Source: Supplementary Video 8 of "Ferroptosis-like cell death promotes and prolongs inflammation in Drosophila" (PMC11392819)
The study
The authors wound living Drosophila embryos with a laser, film the damaged epithelium and the macrophages beneath it, and ask what kinds of cell death occur and how macrophages deal with the dead cells.

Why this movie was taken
It follows macrophages and dead-cell material together at a laser wound in the ventral epithelium (embryos are stage 15 unless stated otherwise). Macrophages express lifeact-GFP (green, labels their actin). Far-red annexin V (white), injected beneath the vitelline membrane before wounding, labels dying cells and their debris. No epithelial marker is shown. Three panels: left, macrophages; middle, annexin V; right, merge. Thin white curved lines appear to outline the embryo. The caption says an asterisk marks the wound. Frames are maximum z-projections from a spinning disc confocal. The first frame is labelled pre-wound; after that the clock is in minutes, ending at 90.0 (182 frames, so probably about 30 s apart). Scale bar 10 µm.

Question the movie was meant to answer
How do macrophages and annexin V-labelled material behave at the wound over time, and what happens to labelled material of different sizes?

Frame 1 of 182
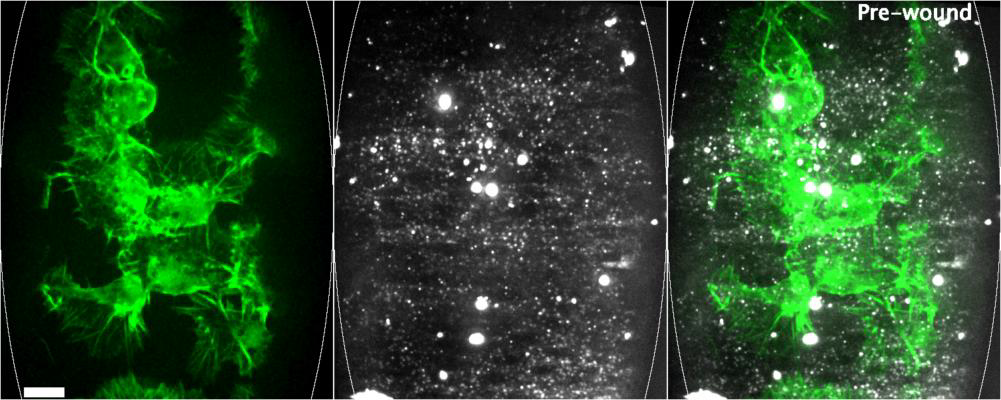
The macrophages (haemocytes) are on routine patrol in an unwounded embryo. By stage 15 they have typically spread along the ventral side in the thin fluid-filled space between epidermis and nerve cord, where they crawl and engulf cells dying in normal development. Here they form a line along the body axis with cells branching off sideways; lifeact reports broad actin-rich lamellipodia ribbed with bundles and spikes, pointing in many directions with no common target. The rounded cell near the anterior or posterior end of the line encloses small actin-edged rings, possibly vacuoles holding earlier meals.

Annexin V binds phosphatidylserine, a lipid exposed by apoptotic cells and made accessible when membranes rupture. It already marks scattered fine specks and a few rounded bodies several micrometres across. Because the probe was injected outside the epithelium, much of this is probably debris or probe aggregates on the embryo's surface. Some bodies overlie macrophages, but a projection collapses depth, so overlap alone cannot show engulfment.

The laser will rupture epithelial cells, create fresh debris and open a route for annexin V. The test is whether macrophages reorient towards this material, and whether small fragments and whole corpses meet different fates. This frame supplies the baseline for both.

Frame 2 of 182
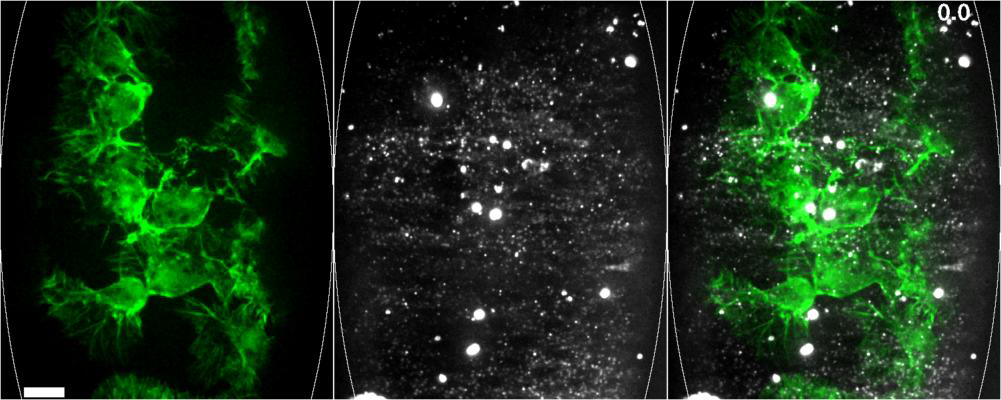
The laser has now damaged tissue, but the macrophages have not yet had time for a directed response. The wound is probably between the central macrophage and the branched cell lateral to it: new annexin V-positive crescents and clumps appear there, and nearby lamellipodia have been reduced to thin, beaded actin strands. Ruptured epithelial membranes would expose phosphatidylserine to the probe at once, without an apoptotic programme. The broken protrusions suggest direct laser damage or rapid retraction, and the central macrophage has drawn in to a smoother, actin-rimmed edge.

Macrophages farther away keep their spread, spiky lamellipodia and show no common orientation towards the damage. Several large annexin V bodies have shifted by a few micrometres while macrophages beneath them, especially away from the wound, stayed nearly in place. This supports my earlier suggestion that these bodies lie on the embryo's surface rather than inside phagosomes. The unstated gap since the pre-wound image means some changes could be ordinary crawling.

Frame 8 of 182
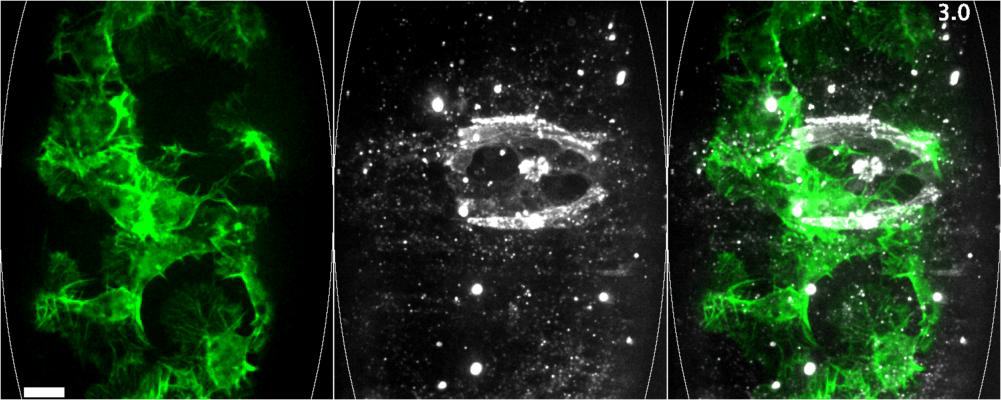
Ruptured epithelial cells now reveal the wound's full extent. Within 30 s annexin V picks out a faint oval about 40 µm long, and over 3 min that rim brightens into beaded bands with little outward spread. The damage was therefore probably set by the laser at once, with brightening reflecting probe entry, binding and continuing phosphatidylserine exposure in torn or dying cells along the margin. In the centre, the earlier crescents become a lobed cluster, probably membrane fragments or blebs. The dark rounded patches need not be gaps or living tissue: in a companion movie of the same study, a laser wound's core fills with nuclei stained by a necrosis dye yet binds little annexin V, while the rim cells carry both labels.

Macrophages have not yet converged. The central cell, partly within the oval, stays spread beneath its edge while actin concentrates where it meets its neighbours; the lateral cell condenses. Thin actin strands persist across the wound, so some protrusions survived. Farther away, lamellipodia remodel without a shared heading. Two large annexin V bodies separate along the rim faster than the macrophage beneath them moves, again favouring loose surface material over phagosome cargo.

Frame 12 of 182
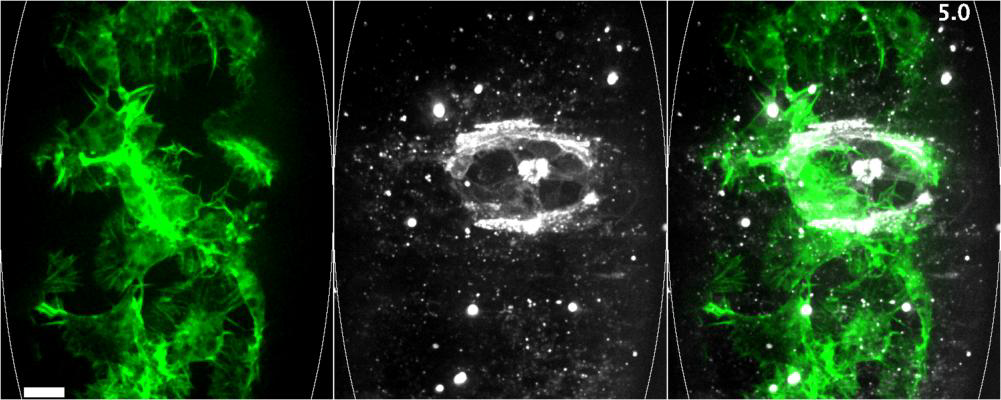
Macrophages at the wound are beginning to polarise, although the response is still uneven. The group beside the oval withdraws much of its broad lamellipodium on the side away from the damage, leaving a spiky arm. It gathers actin into a thick band along cell contacts near the wound, probably through contraction or stacked ruffles. Along the body axis, a macrophage one or two cells away fans its lamellipodium into the gap towards the wound, and its body follows by several micrometres. The lateral cell lengthens with a fringed edge. Another cell spreads sideways, however, so a shared wound cue is plausible but unproven; in other studies, hydrogen peroxide is implicated.

The dead layer stays in place while its rim and central cluster brighten and faint strands become clearer between the dark patches, consistent with continuing annexin V access and binding. The cluster is neither dispersed nor visibly enclosed by an actin cup, so I see no clear uptake of large or small material yet.

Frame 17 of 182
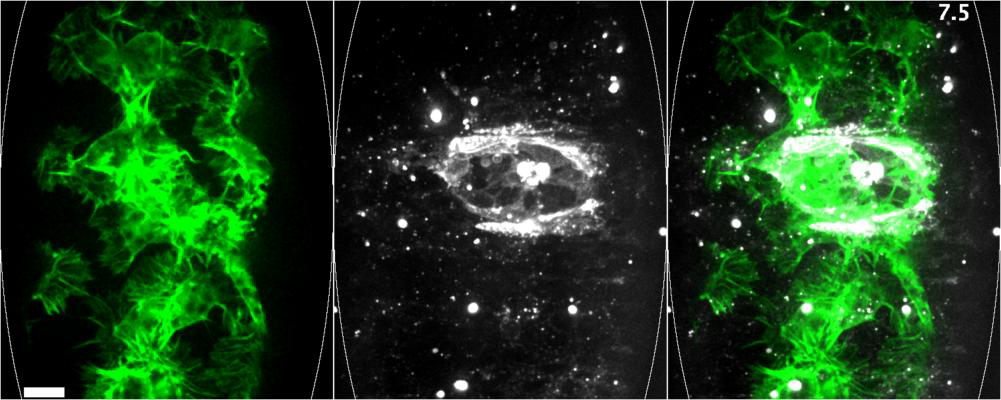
Macrophages are now engaging the dead layer as well as turning towards it. Beside and beneath the wound, the thick actin band between cells breaks up within about a minute into a star-shaped mesh of ruffles and spikes under one half of the oval, with a second actin-rich cluster near its margin. The earlier band therefore looks more like a transient contact that cells released than a lasting contraction. Along the axis, neighbours drop a long side process and push ribbed lamellipodia into the gap facing the wound, while the lateral macrophage spreads along the opposite rim. Approach from several sides strengthens the case for a shared wound cue.

Where the actin mesh forms, a large dark patch fills with small annexin V-positive rings and spots. Macrophages may be tearing or starting to engulf membrane, although blebbing of dead cells would look similar. The rim's inner edge also separates partly from its outer band, suggesting traction or shrinkage. The large central cluster becomes more compact but stays put.

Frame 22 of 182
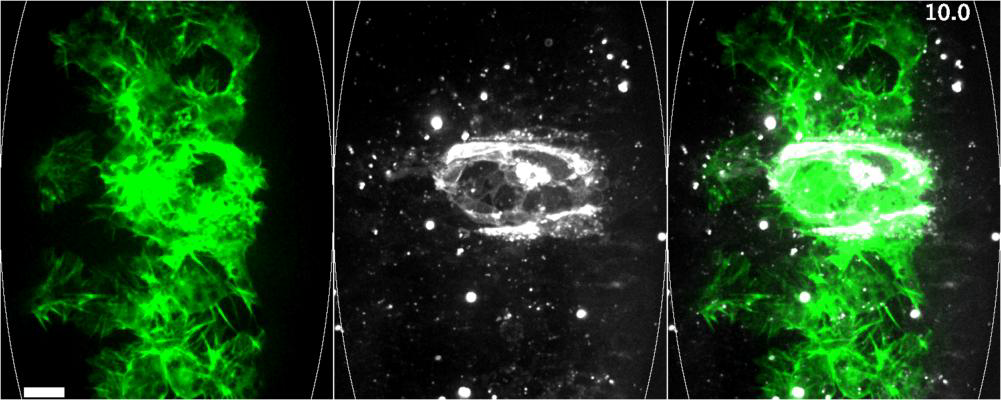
Macrophages are consolidating at the wound, moving from separate approaches to a nearly continuous actin-rich layer beneath it. Over 2.5 min, the star-shaped mesh and the neighbouring cluster merge across most of the oval. One neighbour along the axis fills the gap leading to the wound, while on the opposite side a long process pointing away shortens, consistent with rear retraction behind a wound-directed front. The lateral spiky arm now looks like a separate fan-shaped cell, so my earlier reading of it as a remnant of the central group was probably wrong.

Macrophages leave a rounded, actin-edged opening partly overlapping the large annexin V cluster. It shrinks from a broad gap, so it could be a forming phagocytic cup or simply space between advancing lamellipodia. The cluster becomes more irregular but remains there, so uptake is unproven. The inner rim thickens and draws inward on one side, suggesting continuing traction or recoil of dead tissue.

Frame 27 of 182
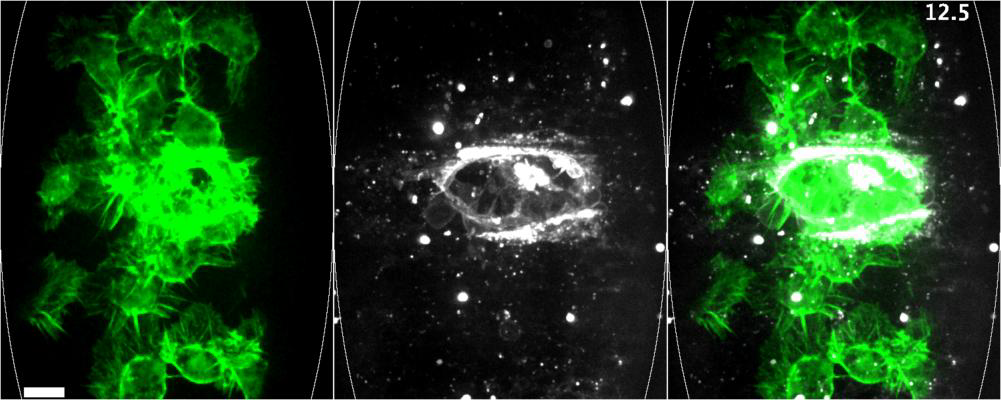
Macrophages are now translocating whole cell bodies into the wound, beyond extending fronts towards it. On one side along the body axis, a vacuole-filled cell pulls in its spread edges, rounds up and moves several micrometres to join the actin-rich mass, leaving short spikes at its rear; a second cell trails it. On the opposite side, a compact cell reaches the margin with a long, thin tail still linked to cells behind, probably stretched by incomplete rear detachment. Gaps open in the line as these cells leave, making directed recruitment more convincing than random patrol, although one lateral cell remains apart.

The actin-edged opening shrinks to about 5 µm and now lies more directly over the large annexin V cluster. That favours macrophages closing around it, but a cup is still unproven because the cluster stays put and lobed. A faint annexin V ring several micrometres wide appears just outside the wound rim, probably a bleb or a swollen, dying cell.

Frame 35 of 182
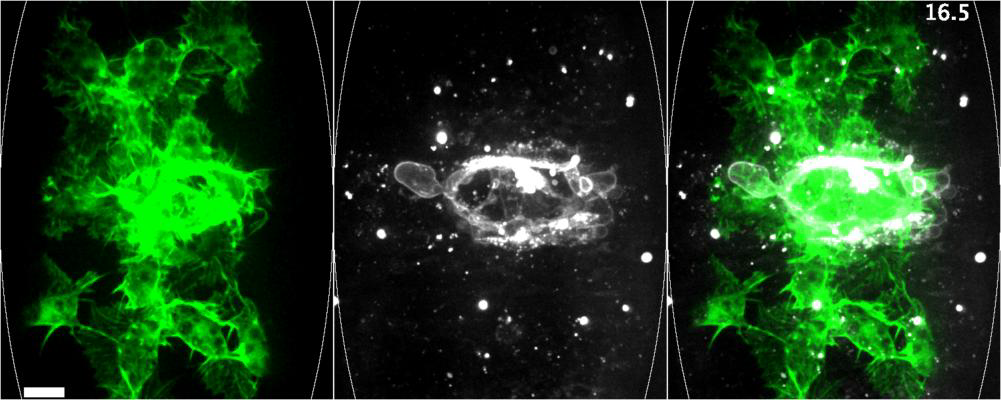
Dying epithelial cells are now ballooning at the wound's ends, creating much larger targets for macrophages. Near one end, where the faint ring lay, an annexin V-outlined sac enlarges over about 2 min to roughly 11 µm long, then narrows to a neck still attached to the margin. Smaller sacs appear at the opposite end. Dark interiors with labelled shells suggest fluid-filled membrane blebs, as in osmotically swelling necrotic cells, rather than compact apoptotic corpses. Part of the once-continuous rim breaks into beads, so small fragments and large sacs now coexist.

Macrophages pack more tightly beneath the wound; the compact recruit loses its long tail and joins the mass, supporting delayed rear detachment. Curved actin edges lie beside the new smaller sacs, and an actin bundle briefly extends towards the large sac's neck, perhaps gripping or probing them. The central opening narrows further, but its annexin V cluster now abuts the rim rather than entering a visible phagosome, so engulfment remains unproven.

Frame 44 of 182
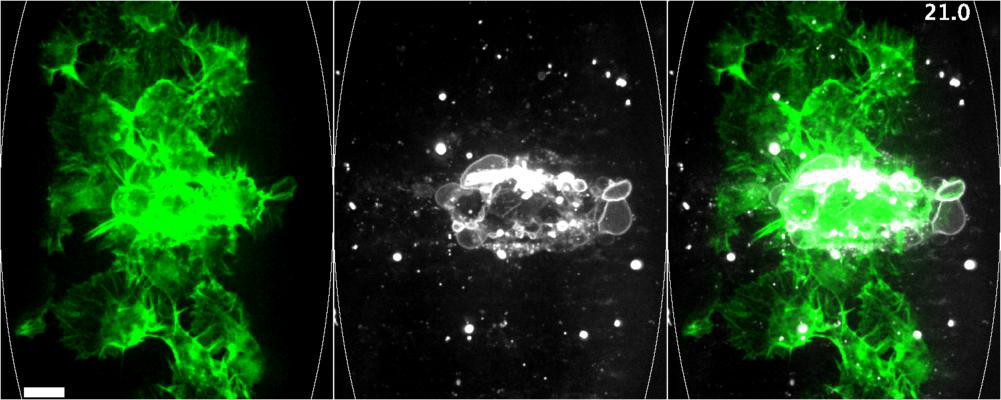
Macrophages now appear to be handling the large membrane sacs, pulling on some and wrapping others. The 11 µm sac swings back within about 2 min and flattens along the wound margin, while a curved actin process beside its neck shortens into the macrophage mass. This strengthens the gripping idea, though recoil of the neck or flow could also move it. Nearby, an actin ring roughly 7 µm across appears around a dark, annexin V-edged patch; it could be an early phagocytic cup, but its size also suits the rim of a macrophage rounding up beneath the dead layer.

At the opposite end, dying cells inflate two sacs. A macrophage arm loops closely around the smaller one (about 7 µm long), the clearest sign of attempted engulfment so far; the larger neighbour, about 10 µm, has no matching actin outline. Depth is collapsed, so complete enclosure is unproven.

The dead rim breaks further into beads and vesicles, supplying smaller targets. Nearby macrophages keep spreading towards the wound, but more distant cells still fan out in various directions, so recruitment remains local.

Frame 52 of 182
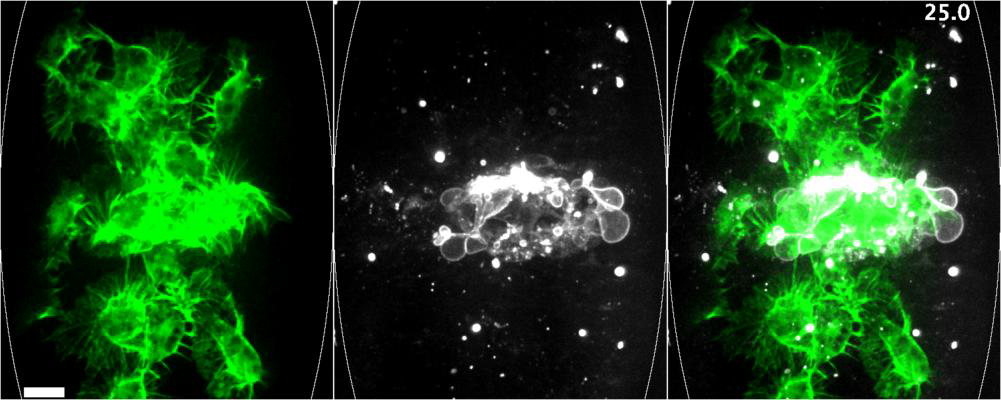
Macrophages at the wound grip and release the large sacs rather than swallowing them. The actin loop around the smaller sac at one end lasts less than about 2 min, then retracts into a spiky front. The sac remains outside the mass, first pinched and later stretched towards a bright tip, so my earlier sign of engulfment now looks like a failed or abandoned attempt. Its larger neighbour also persists. At the opposite end, the actin ring around the dark patch blurs by about 23 min without closing on cargo, and a rounded, actin-poorer area of cell size remains there, so it was more likely a macrophage's body than a cup. From beside it macrophages drive a pointed actin-rich process towards a new knot of small vesicles.

The 11 µm sac flattened along the margin loses its outline, while folded membrane appears inside the rim. It may have burst, collapsed or been dragged inward. Another sac nearby swells slightly, so dying cells are still ballooning.

Fine annexin V specks overlap a lateral macrophage, possibly as small meals. Cells along the axis keep remodelling, but gaps and thin tethers now separate them from the wound group, again suggesting local recruitment.

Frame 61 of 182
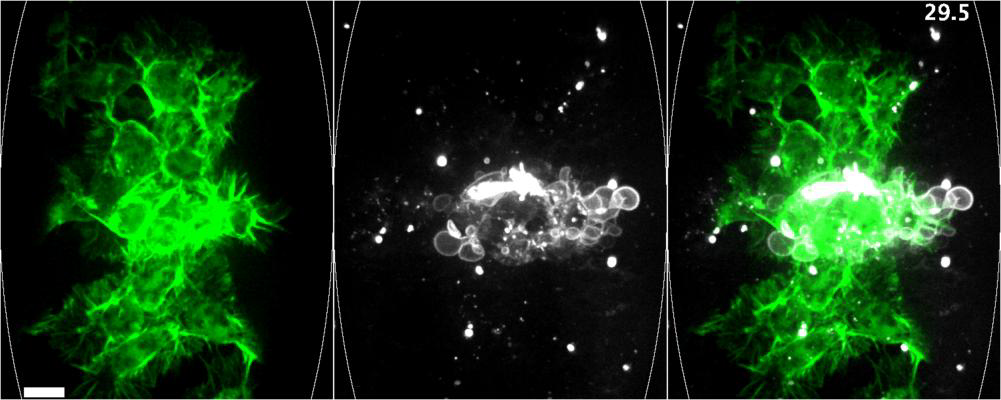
Macrophages pull at one end of the wound while the large sacs there are stretched and folded. First, the paired sacs deform: over about 2 min the upper one narrows into a neck with a small outer bulb, and macrophages lay an actin process along that neck out towards the bulb. As the process withdraws, between 28.5 and 29.5 min, the lower sac, about 7-8 µm across, creases and flattens to a strip while a rounded membrane dome bulges beside it and the bulb rounds up. Macrophage traction would fit, but tension or fluid moving between connected membranes could do the same. The small vesicles below were mostly there before the sac creased, so they are not clearly its fragments.

A rounded actin outline about 7-8 µm wide also becomes clear next to the sacs by 28 min and stays. It frames several annexin V specks of 1-2 µm and bears spikes all round, so it is best read as a macrophage's own rim, with the specks probably small meals. At the opposite end, sacs persist and change shape.

Neighbours on both sides along the axis close the gaps to the wound, so my view of strictly local recruitment looks too narrow. Within the mass, actin resolves from a dense mesh into the rims of separate cell bodies.

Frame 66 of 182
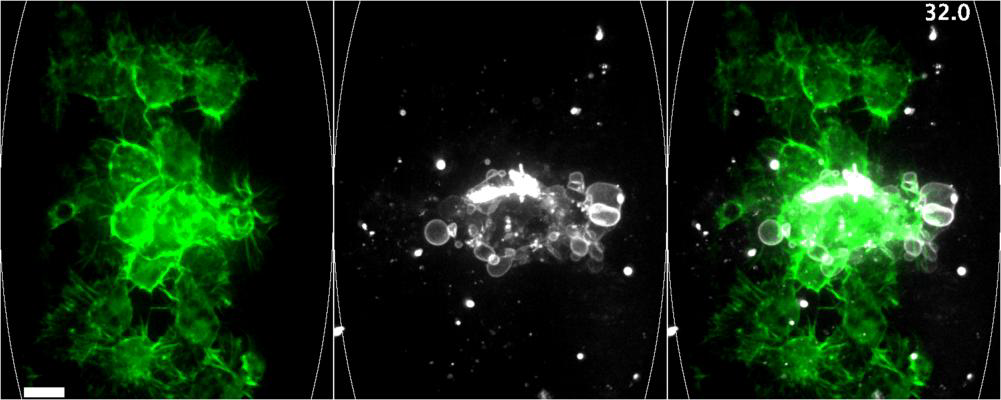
Macrophages at the wound draw together into a compact mass, while dying cells keep reshaping their large sacs beyond its edge. At one end, the creased sac and its dome become one larger sac within 30 s, probably by refilling, so it was deformed rather than destroyed; its outer partner is then pulled or pressed back by several micrometres and flattens against it. A macrophage lays a thin actin veil over the refilled sac as far as its outer edge for about 1.5 min, then loses it without enclosing the sac. A small actin loop fits a vesicle of about 4 µm below more closely, but only briefly. At the opposite end, one sac rounds into a stable sphere about 6-7 µm across; its neighbour flattens and gives way to smaller vesicles along the rim, where an actin-edged macrophage now overlaps them. That is contact, not proven uptake.

Along the axis on one side, some macrophages stay pressed to the wound mass while others separate, leaving thin tethers, so the gap closure I noted earlier was partly temporary. A lateral macrophage contracts around a dark, actin-edged vacuole roughly 3 µm across, possibly a phagosome, though no clear annexin V cargo fills it.

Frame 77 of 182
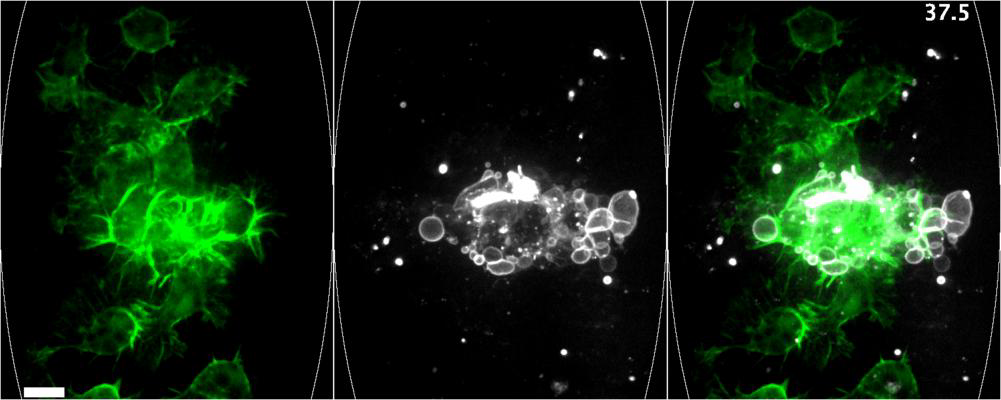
Macrophages now seem to deal with debris according to its size: they hold small fragments within the mass, while large sacs stay outside it. Near the paired sacs, a macrophage outlined by actin overlaps annexin V specks of about 1-2 µm, and bright spots stand out across the darkening wound centre. Uptake of small debris is likely, although the projection cannot prove it. Inside that outline an actin ring about 4 µm wide lights up beside the specks at 36.5 min and is almost gone by 37.

Medium sacs are tested briefly. On the rim facing neighbours along the axis, one sac of a pair, about 5 µm wide, lies within a complete actin ring at 34 min; 30 s later the ring is gone and the sac is intact. Its partner swings outward for about 2 min, then folds back. The 6-7 µm sphere at one end barely changes while actin spikes reach its edge without wrapping it, and the paired sacs swell, flatten and press together.

Within the mass, actin thickens into curved bundles, suggesting contraction. Along the axis, neighbours round up, pull out tethers and separate, so recruitment is not steadily accumulating cells. The lateral vacuolated "macrophage" shrinks and vanishes within about 2 min, so it was probably a retracting process.

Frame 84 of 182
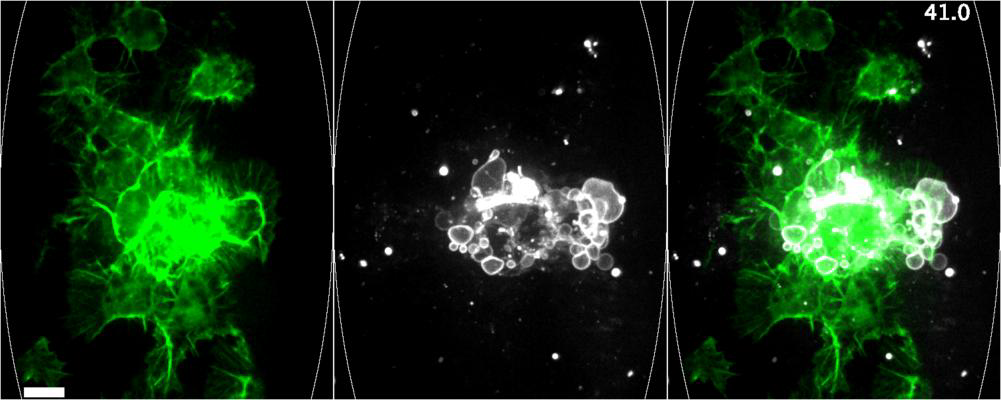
Macrophages contract around the wound while the large sacs at both ends are drawn inward, so traction now looks likely. Within about 2 min, the previously stable 6-7 µm sphere moves roughly 7 µm to the rim and deforms, and the long actin spikes beside it shorten. At the opposite end, the inner paired sac flattens and folds and its partner shifts inward by about 5 µm, while protruding spikes give way to a smooth actin loop edged by a thin lamellipodium. Opposing movements rule out simple drift, though recoiling dead membrane or epithelial closure could contribute.

Pulling has not become swallowing: the smooth loop is the rim of the macrophage already at that end, and it frames a cluster of small vesicles while the larger sac remains largely outside it. On the rim facing neighbours along the axis, flattened membrane inflates into a sac about 10 µm long and stretches to a narrow tip along an actin edge. Actin thickens across the mass as neighbours on one side spread fans against it; on the other, one cell compacts and separates.

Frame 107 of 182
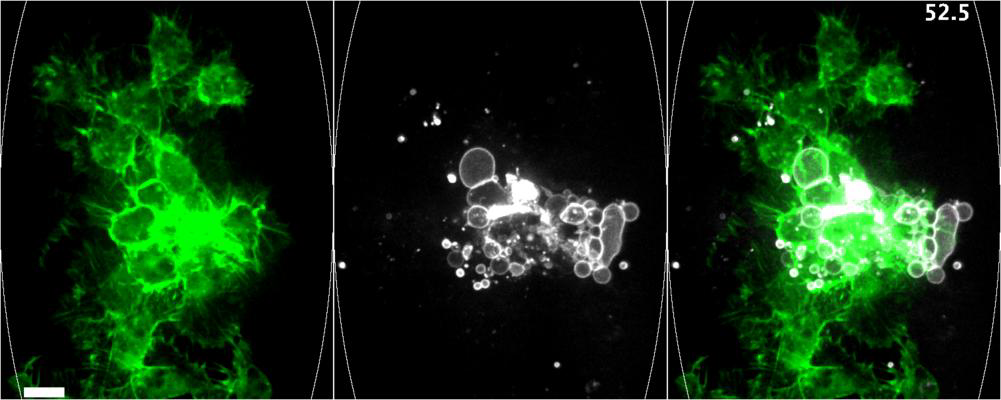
Macrophages now sit among more small annexin V debris, while the medium and large dead membranes change shape but mostly survive. The sphere dragged to the rim does not break: between 43.5 and 50 min it squeezes upright, slides along the margin and rounds up again at about 5 µm, now holding brighter spots, beside the compacted rim. Over the same minutes compact 1-2 µm spots roughly double in number across the wound, mostly over actin-rich cells. Macrophages may be tearing and ingesting fragments, though collapse of small blebs, or debris merely overlying the cells, could look similar.

The sac on the rim facing neighbours along the axis flattens by 43 min, then rebounds to 9-10 µm on a bright base, above a dimmer sac edged by an actin arc. The big sac at one end stretches outside a row of smaller vesicles as the macrophage's smooth edge there opens into spikes, so the inward pull I inferred earlier was temporary at best. That macrophage's rim overlaps an annexin V-lined body of about 5 µm holding brighter spots, a possible phagosome, although it could simply lie over the cell.

Rounded, actin-edged outlines emerge around the dense mass, either packed cell bodies or large vacuoles.

